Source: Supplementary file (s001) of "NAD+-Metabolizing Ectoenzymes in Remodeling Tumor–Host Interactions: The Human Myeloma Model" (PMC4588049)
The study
A review with the authors' own data on CD38, a surface enzyme that consumes extracellular NAD+ and is highly expressed by human multiple myeloma cells. Part of it examines what happens when myeloma cells are exposed to Daratumumab (DARA), a therapeutic human antibody against CD38.

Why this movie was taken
The text cites the supplementary file when discussing microvesicles (defined there as plasma-membrane vesicles of 100–1000 nm) and myeloma cells treated with therapeutic antibody. The file has no descriptive caption. The single greyscale panel, with bright spots and diffraction rings on a dark background, looks like light-scatter imaging of particles in suspension (as in nanoparticle tracking), but the paper does not state the method. If so, brightness reflects scattered light, not a specific marker. The cell line (BF01 is used elsewhere in the paper), antibody dose, frame interval and scale are not given, and no untreated control is shown. The frames carry no labels or clock.

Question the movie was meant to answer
Are vesicle-like particles detectable in material from antibody-treated myeloma cells, and how do they look and move?

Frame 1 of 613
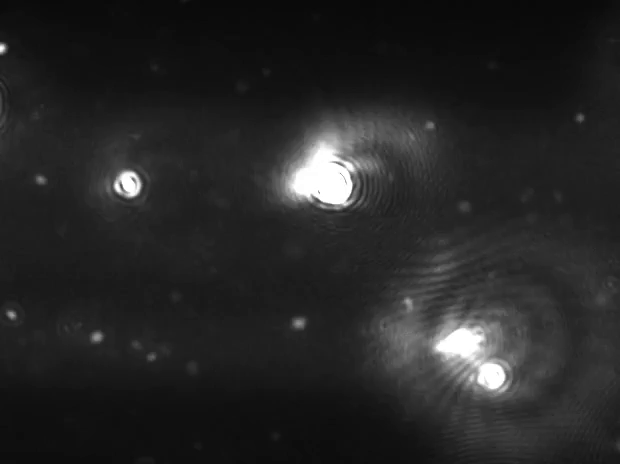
The system is probably a suspension of membrane vesicles shed by myeloma cells exposed to daratumumab. In myeloma and other cells, microvesicles form when the plasma membrane bulges outward and pinches off, typically as calcium rises, lipid asymmetry is lost and the underlying actin cortex loosens. Each vesicle takes surface proteins with it, so CD38 could leave the cell this way. Daratumumab is bivalent and can crosslink CD38 into clusters, which may favour shedding of antibody-CD38 complexes. Vesicles that also carried partner ectoenzymes could go on converting NAD+ toward immunosuppressive adenosine away from the tumour cell.

The suspension already holds a very mixed population: many faint, separate particles, one isolated ringed particle, and a few intense bodies, some touching or overlapping. Small particles scatter light very steeply with size, and focus and saturation add to this, so the bright bodies are probably larger vesicles, clusters or cell fragments, but their glare exaggerates their size. Apoptotic bodies, protein aggregates and antibody complexes could look the same, and nothing here marks CD38. Without an untreated control, the particles cannot be attributed to daratumumab. The coming frames can test whether they jitter independently by Brownian motion, drift together with the fluid, or stay joined.

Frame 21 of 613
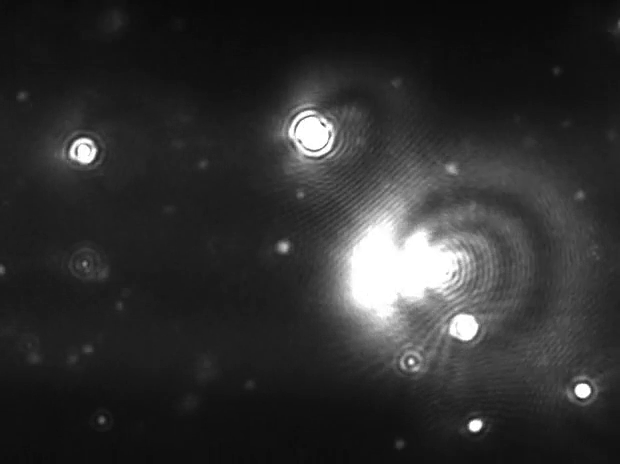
The vesicle suspension is being carried by bulk fluid movement while its particles jitter by Brownian motion. Bright bodies and faint particles alike shift toward the upper left, but by unequal amounts, and two more compact particles enter, one from the lower edge and one from the right edge. The unequal shifts, with successive steps that are uncorrelated and about as large as the drift itself, show that the stage is not simply moving. Flow within the chamber fits better, and in nanoparticle tracking such drift usually points to a bubble, leak or tubing fault (PMC3760643). None of this needs living, motile material.

The largest body flares and fades repeatedly without steady growth, so it is probably not accumulating or releasing membrane. An irregular aggregate or cell fragment tumbling in the light would scatter this unevenly, whereas the isolated ringed particle's scatter varies only about 1.5-fold, as a rounder vesicle's might. The side lobe on the upper ringed body also comes and goes, consistent with rotation of an asymmetric particle and not with budding.

The large body and its round neighbour moved apart early, then kept their spacing, so they were probably neighbours and not tightly fused. No vesicle is seen forming from a cell.

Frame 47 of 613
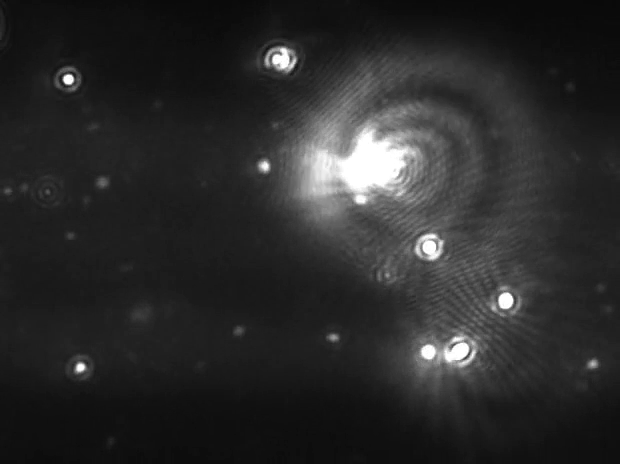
The vesicle suspension keeps moving upward as a whole, so bulk transport still dominates. Individual particles nonetheless follow their own paths, as independent bodies with Brownian motion and differing depths in the fluid would. The right-hand compact particle slips leftward faster than the rest. Near it, a smaller particle draws away from its brighter companion and then closes in again, showing they are not rigidly joined.

The large body still flares and fades, while its gap to the round neighbour, steady at first, widens by about a third in the second half of the interval, further evidence that the two are separate. A tiny particle keeps close beneath the large body; it could be loosely tethered or merely overlapping in depth, and it was already separate early on, so this is no evidence of budding.

The isolated ringed particle tightens to a compact spot and its scatter falls to about a third, so it is not a constant scatterer. That is probably a change in focus or light, not membrane shrinkage. Likewise, particles brightening at the lower edge are probably entering stronger illumination rather than growing.

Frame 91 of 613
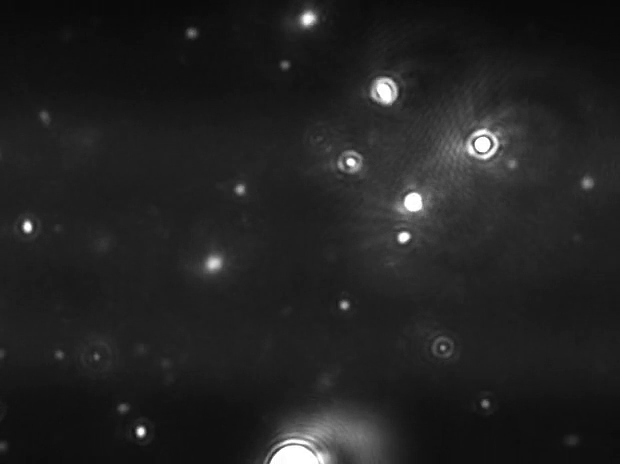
The vesicle suspension is still being carried upward, so its population in view is turning over by transport, with no vesicle seen being made. The two upper bright particles leave past the top, while a new, very bright body comes in at the bottom, perhaps a large vesicle, aggregate or cell fragment.

The formerly dominant body collapses abruptly to a compact spot as it rises, then dims further and partly recovers. No spray of particles appears around it, so rotation, depth or illumination explains this better than rupture. I therefore leaned too heavily on its glare when calling it the largest body. Its round neighbour brightens and then fades into a ringed form, again without evidence of membrane gain or loss.

In the lower pair, the smaller particle overlaps its brighter companion, swings from beside it to below, then separates but stays close. Passing at different depths or weak association could explain this; stable fusion does not fit.

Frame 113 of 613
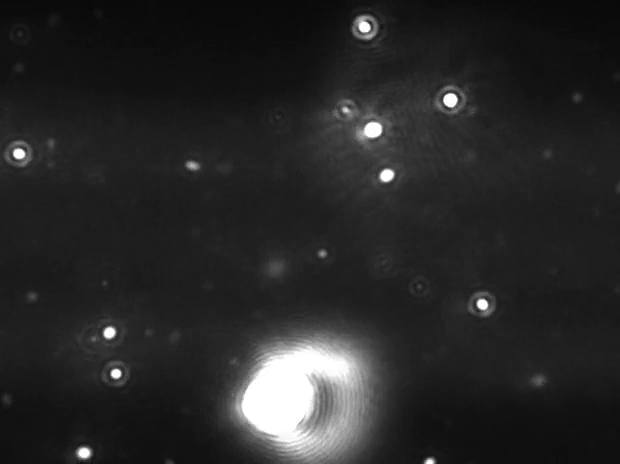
The vesicle suspension is still being transported upward, and its incoming bright body now behaves like an unevenly scattering particle rather than a growing vesicle. It collapses to a modest set of concentric rings, then flares far beyond its original glare within a few frames. Membrane could hardly be lost and regained this way. Tumbling of an irregular cell fragment or aggregate, or passage through uneven light or focus, is more likely. Its peak brightness therefore cannot be used to size it.

The upper particles remain independent: the smaller member of the pair closes in on its brighter companion, then moves away again below it. That companion meanwhile approaches the fading ringed particle without visibly joining it. On the left, a compact particle overtakes a faint ringed one, crossing over it on the way; random Brownian steps are large enough to cause this, though different flow speeds at different depths could add to it. One diffuse particle fades from view while another appears elsewhere, probably through changes in depth. No particle visibly buds, fuses or bursts.

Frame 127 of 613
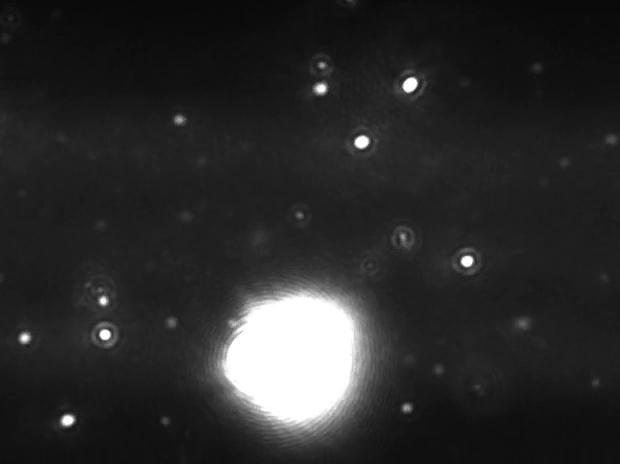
The vesicle suspension keeps drifting up and left, and its large bright body is still not visibly gaining membrane. Its scatter fills in unevenly: a bright lobe and a curved arc join around a dark, fringed gap, which narrows, persists and finally saturates. The saturated area more than doubles while the outer halo widens by only a tenth to a fifth, so rotation of a large irregular particle, probably an aggregate or cell fragment, explains this better than swelling or fusion of two vesicles.

A dim particle to its right flashes brightly, fades, flashes again and fades, while nearby particles do not flash with it. Tumbling of a flattened or elongated particle is therefore likelier here than a shared change in illumination; a rounder vesicle should scatter more steadily.

The upper pair separates as the brighter member moves left faster and dims, further weakening the idea that they are tethered. A faint ringed particle beside the lower-left spot is lost from view, and a ringed particle then appears above the spot. The jump is unusually long for one particle, so these may be two different bodies overlapping the spot in turn. No budding or rupture is visible.

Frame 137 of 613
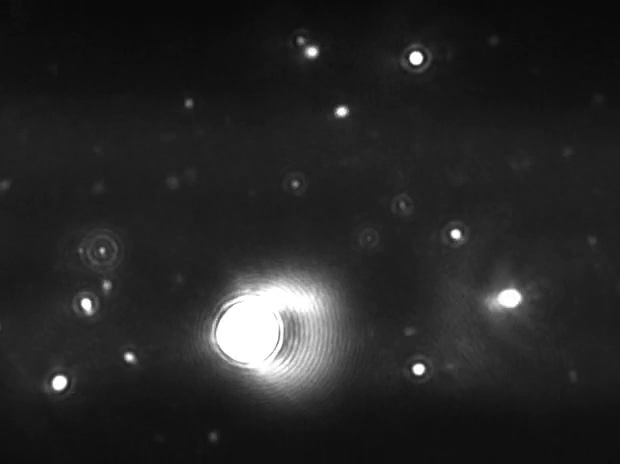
The suspension still behaves as drifting, turning particles, and the large body's recent filling-in has now reversed. Its saturated mass opens first at a small central gap, then resolves into a rounded lobe with a fringed crescent on one side. Such rapid reversal argues further against membrane growth or fusion and fits rotation or changing focus and illumination. The lobe's smooth outline could itself be diffraction, so it does not prove a spherical vesicle.

To its right, the particle that flashed in the last interval stays dim for most of this one, then flares again at the end with a diffuse glow, while its neighbour above dims. An irregular aggregate or fragment repeatedly turning into a strongly scattering orientation is likely. The glow alone is not evidence of rupture, since no separate fragments emerge. A lower particle brightens and stays compact, probably after moving into better focus or light.

On the left, the faint ringed particle separates clearly from its spot, confirming they merely overlapped. The close pair at the top draws nearer without merging.

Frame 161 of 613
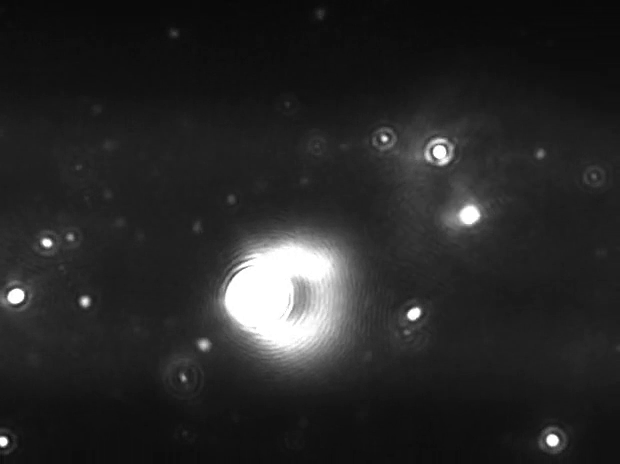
The suspended bodies are still carried upward, and the large bright body rises somewhat slowly, at about two-thirds of the average speed, edging slightly rightward while most others move left. The flashing particle to its right is unusually fast and covers more than twice its distance. Random Brownian steps are large enough to produce such differences over so few frames, so neither settling of a dense cell fragment nor slower flow near a wall is needed. Its round lobe keeps its width while the surrounding crescent dims and then refills, again favouring changing scatter over membrane gain.

The flashing particle flares early with a wide diffraction halo, dims sharply, then flares twice more as a single body, further weakening rupture and supporting tumbling.

A faint ringed particle appears beside the lower-right compact one and swings beneath it. No neck or stepwise separation is seen, so passage or loose association is likelier than budding. The close pair at the top overlaps into one elongated spot and then leaves view, so whether its members joined cannot be judged. Fresh particles enter from below.

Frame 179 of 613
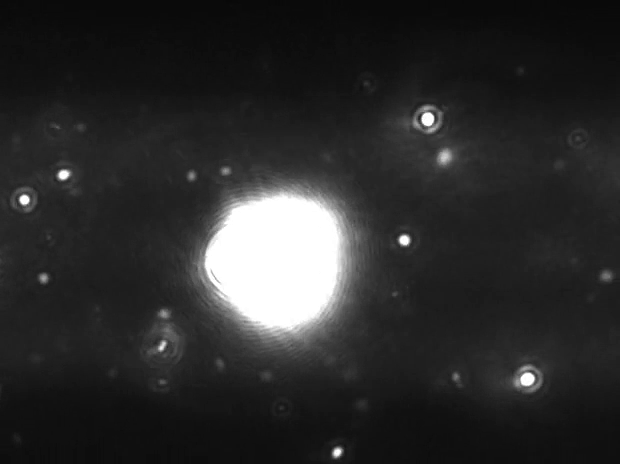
The vesicle suspension keeps drifting up and left, with no sign that the large bright body is growing. Its dark gap fills, reopens around a smooth lobe and fills again, showing that even a repeated change from lobed to solid probably reflects rotation, focus or lighting, not fusion. It rises about half as far as the compact particle on its right, but at about four-fifths of the average speed, so that particle is fast and the large body is hardly slow. Its earlier rightward drift has not lasted either: it now edges left, as random steps on a shared drift would produce.

That compact particle leaves behind the faint companion noted before, arguing against a stable tether; since the companion had only just come alongside, budding remains unlikely. The left pair also separates as its fainter member brightens and rises faster.

The flashing particle dims abruptly, then recovers partly as an elongated smear. A ringed particle at lower left vanishes, and one reappears nearby with a bent core; if they are the same, this too is probably tumbling of an irregular aggregate or fragment, unlike a round vesicle.

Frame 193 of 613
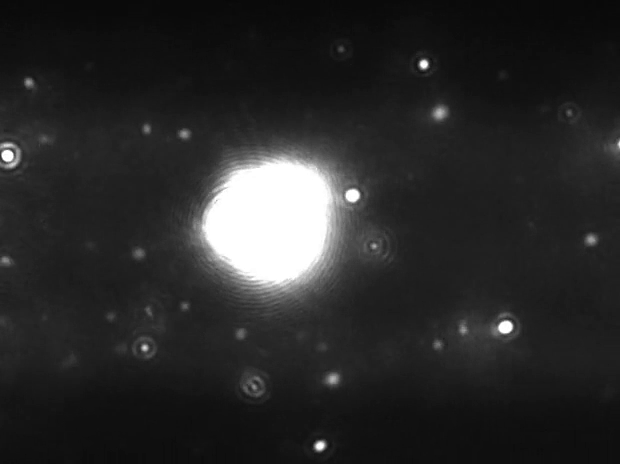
The suspended particles are still carried upward and left, but two of them now come close to the large bright body without visible capture. The compact particle on its right moves left much faster and closes the gap, as random Brownian steps on the shared drift could; attraction is not needed. The large body now rises faster than the average particle, so its earlier slowness was not lasting, which weakens steady settling as the explanation. It stays saturated and ends slightly smaller, with no sign of membrane gain.

Below that neighbour, a faint particle becomes clearly ringed beside the large body. It is the dim companion that had been trailing the compact particle, already separate, so a change in focus or light is likelier than budding.

At lower left, the bent-core particle vanishes and one like it reappears faintly higher up, while a separate particle below it sharpens into a ringed spot. A ringed particle lower in the field briefly shows a split core, probably from rotation or focus, since no two bodies separate.

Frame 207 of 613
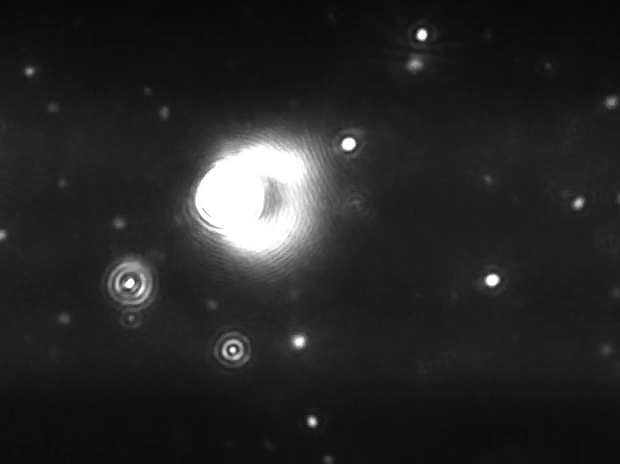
The suspension still looks like drifting, turning debris, and its clearest new behaviour is an on-off flash from the bent-core particle at lower left. It brightens into a ringed spot, disappears, then returns much brighter, while the faint ringed particle just beneath it stays visible throughout. If this is one body, as its steady place beside that neighbour suggests, a flattened or elongated fragment or aggregate is turning through strong and weak scattering angles; lighting shared with its neighbour cannot explain it. The lower ringed particle's core becomes single, distorts, then becomes single again, so it was not dividing.

The large body's dark gap reopens beside its smooth lobe, again without membrane loss. Its compact right-hand neighbour and the faint ringed one below both outpace it, the compact one about twofold, so their approach ended without capture. The large body itself rises only slightly slower than the average particle, so the difference is mostly its neighbours' speed, within the range of Brownian scatter, and settling need not be involved.

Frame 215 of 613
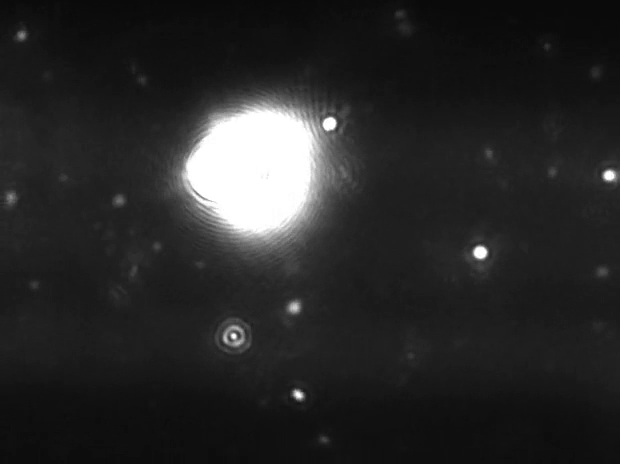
The suspended material keeps drifting up and left, and the large body now rises at least as fast as its compact right-hand neighbour and keeps pace with the average particle. Since its slow spell began it has averaged about nine-tenths of the general speed, so there is no sustained lag, and steady settling is not a good explanation. Brownian scatter on a shared flow fits, although saturation blurs its true centre. Its crescent first dims, then fills back in until the gap is nearly lost in glare, repeating the reversible scatter change without evidence of membrane gain.

The flashing particle at lower left vanishes abruptly while its faint ringed neighbour remains, again suggesting rotation. That neighbour then fades too, so depth or focus changes may also contribute here.

The ringed particle below the large body stays concentric and rises slowly, as a rounder vesicle out of focus might. At the top, the lower of two particles disappears, returns brighter than its partner, then both dim; they draw closer without visibly fusing. The faint ring beside the large body is lost in its fringes, which is not evidence of uptake.

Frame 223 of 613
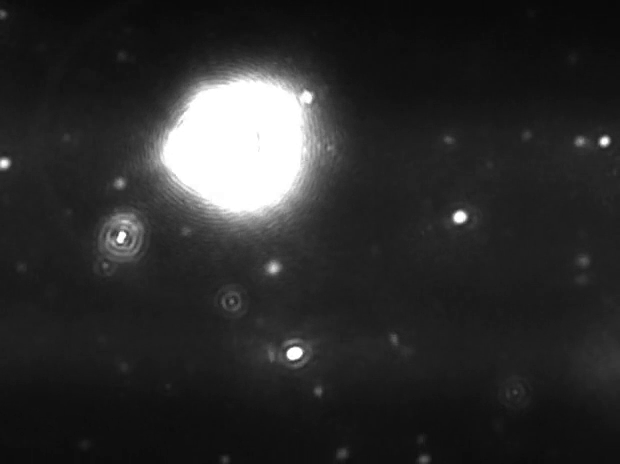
The suspended material keeps drifting up and left, and the flashing particle at lower left now gives better evidence of tumbling. It reappears with a bright core and rings, vanishes for a moment while its faint ringed neighbour stays visible, then returns with its elongated core turned closer to upright. A flattened or rod-like fragment or aggregate would behave this way, whereas a round vesicle should not.

The large body flares outward and shrinks back without net membrane gain. Its compact neighbour is overlapped by the glare yet persists as a distinct spot at the edge, so neither contact nor fusion is shown.

At the far right, a faint body shows first on one side of a bright particle, then on the other, before separating leftward. It probably passed at another depth and did not bud off.

The ringed particle below the large body dims, briefly loses its concentric core and now rises faster than the large body, so my suggestion that it is a round vesicle is weaker.

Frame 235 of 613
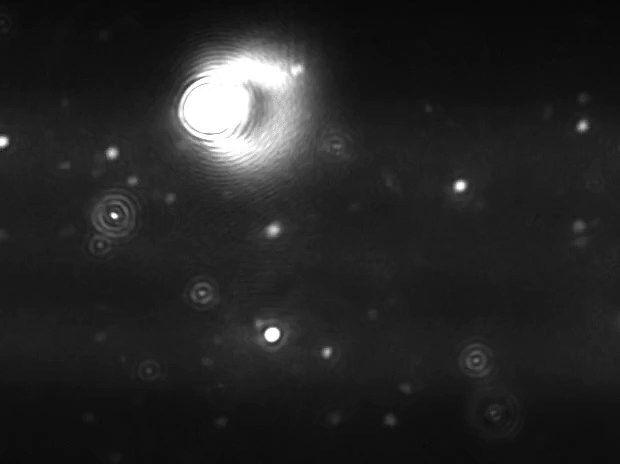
The suspended bodies keep drifting upward, and the large body again changes its scatter abruptly without evidence of membrane loss. It stays saturated for most of the interval, then suddenly resolves into a smooth lobe and fringed crescent. No fragments emerge, so rotation or changing light fits better than rupture. Its compact neighbour rises with it and keeps its place at the rim. A loose tether is possible, but so is temporarily matched flow, since they moved at different speeds before.

The faint ring to the right re-emerges from the glare, lagging in place as the large body rises, which further argues against uptake.

At lower left, the flashing particle fades, is briefly lost, then returns with a compact core instead of an elongated one, supporting tumbling. Its faint neighbour stays visible and keeps almost the same spacing, so the two may be loosely associated or share a fluid layer.

At lower right, a second ringed particle appears beneath a brightening one, already well separated; entry into focus or light is likelier than budding.

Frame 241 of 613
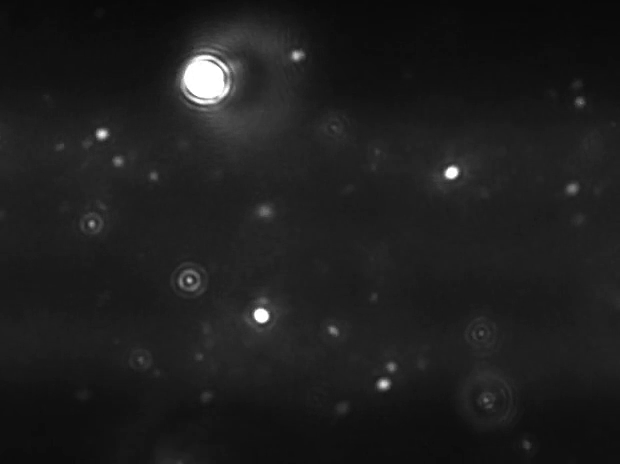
The drifting material loses much of its scatter around the large body, but nothing suggests it sheds membrane. Its saturated mass brightens briefly, then the crescent dims and almost vanishes, leaving a round core with a tight fringe. No fragments spread out, so rotation or a change in light or focus remains likelier than rupture.

With the glare gone, the compact neighbour is a clearly separate spot. It rises only about half as far as the large body, which weakens the loose tether I considered earlier.

At lower left, the flashing particle's core stays bright while its rings smear over the faint neighbour, then it disappears abruptly. The neighbour survives, and only a faint spot remains near the flasher's expected place, consistent with tumbling. Their gap had narrowed beforehand, so my suggestion of near-constant spacing no longer supports association.

Below the centre, one particle brightens as it closes on a separate dimmer one, while the ringed pair at lower right draws apart: independent paths, with no visible budding or fusion.

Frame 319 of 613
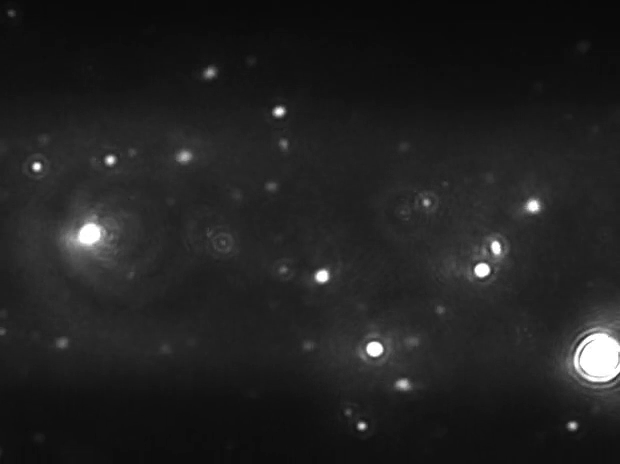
The suspension is exchanging its contents by transport, as the old large body leaves past the top, with no visible breakup. Its compact neighbour also leaves without having visibly joined it, so a tether remains unsupported. At lower left, the flashing particle blinks on and off a few more times early in the interval and is then lost.

A new large body enters at lower right as distinct concentric rings, then floods to saturation soon afterward. This repeats the earlier body's jump between rings and glare in a separate particle, so such jumps are poor evidence of membrane growth. Another body at lower left sharpens from a diffuse glow into a bright core with a lopsided halo, probably by rising into focus and light.

The ringed particle once below the large body has an elongated core briefly, then regains clean concentric rings before fading. A round vesicle changing depth is plausible again, though an irregular aggregate is not excluded.

On the right, the lower, ringed member of a close pair climbs past its partner along the same side, so their up-down order reverses without merging. Passing at different depths, or contact and slipping by, would look like this. No budding is visible, and the source cells remain unseen.

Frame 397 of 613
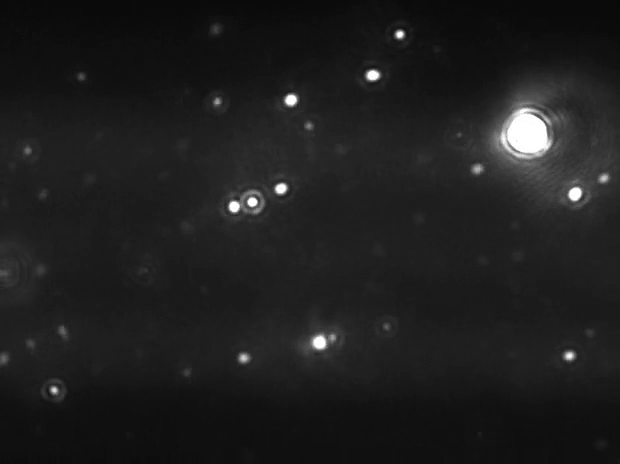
The suspension is still carried upward and left, but its new large body behaves more like a rounded particle than the previous one did. After brief mottling at its centre, it keeps a saturated, circular core within complete rings as it crosses the field, so I was too quick to liken it to the old body. It also jitters by Brownian motion about as much as much smaller-looking compact particles. Since larger bodies diffuse more slowly, its glare probably exaggerates its size, and a big cell fragment is unlikely. A vesicle or small apoptotic body could scatter this steadily, though saturation may hide internal change and diffraction may smooth its outline.

By contrast, the uppermost of three bright particles on the right flares with a swirling halo, becomes compact, dims and brightens again. No fragments emerge, favouring tumbling over rupture. The close pair beneath it separates and stays apart, as independent particles would.

The lopsided body on the left seems to fade to a faint spot. Near the centre, three particles shuffle and crowd without visibly merging. A dim companion beside the lower bright particle shows no neck; arrival from another depth is likelier than budding.

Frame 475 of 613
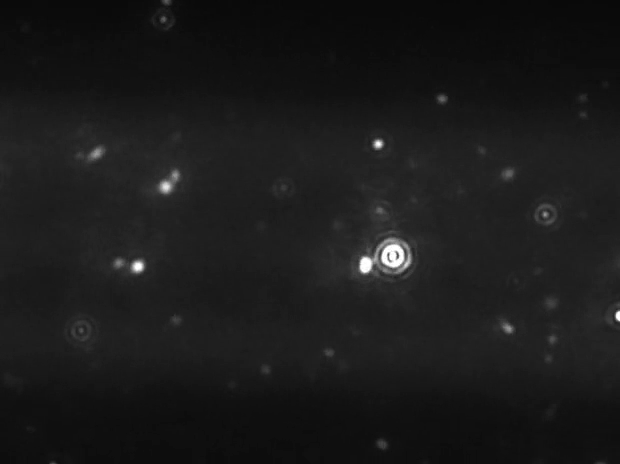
The suspension keeps turning over by upward, leftward transport, and the rounded large body now loses its steady glare. It collapses early from a saturated disc to a much smaller concentric ringed form, briefly shows a split bright core, then leaves past the top as rings again. No fragments spread from it, so changing focus or light is likelier than rupture, and I gave its earlier steadiness too much weight. A round vesicle or apoptotic body remains possible.

The two left members of the central trio keep company for most of the interval. They overlap almost into one spot, part, overlap again several times over some fifty frames and swing around each other, always resolving into two, before drawing apart near the top. That rules out visible fusion. It goes beyond a single passage, however, and would also fit a loose, reversible association, perhaps antibody-linked, as well as chance overlap at nearby depths.

Below, a ringed particle fades amid a hazy patch and then brightens, arguing against bursting. The compact bright body trailing beneath it closes in and ends alongside at its lower left; adjacency alone shows neither capture nor budding.

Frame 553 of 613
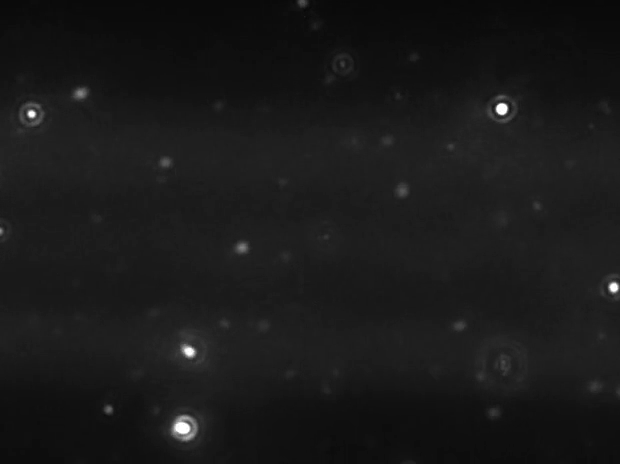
The suspension shows another close encounter without lasting capture. The compact body, beside the ringed one at the end of the last interval, passes from its lower left to its upper left, stays almost against its rings for about fifty frames, then pulls ahead, rising about a third farther overall. Brownian wandering in a shared flow can explain this without budding. A weak, reversible association cannot be excluded, but a stable bond can.

The ringed body dims and regains its bright rings several times, then fades to a faint ring near the top, staying concentric throughout. Changing depth or light fits, and a round vesicle or apoptotic body remains plausible. As its neighbour stays bright while it dims, a uniform lighting change is unlikely.

On the left, a faint ringed particle gains a bright core, probably as it moves into better focus or light, while a lower central particle briefly looks two-lobed and then single, as a tumbling fragment or overlapping pair could. A new bright body enters at the bottom. Above it, a bright spot sits off-centre in a faint ring, so overlap or a scatter flash is possible. No rupture is visible.

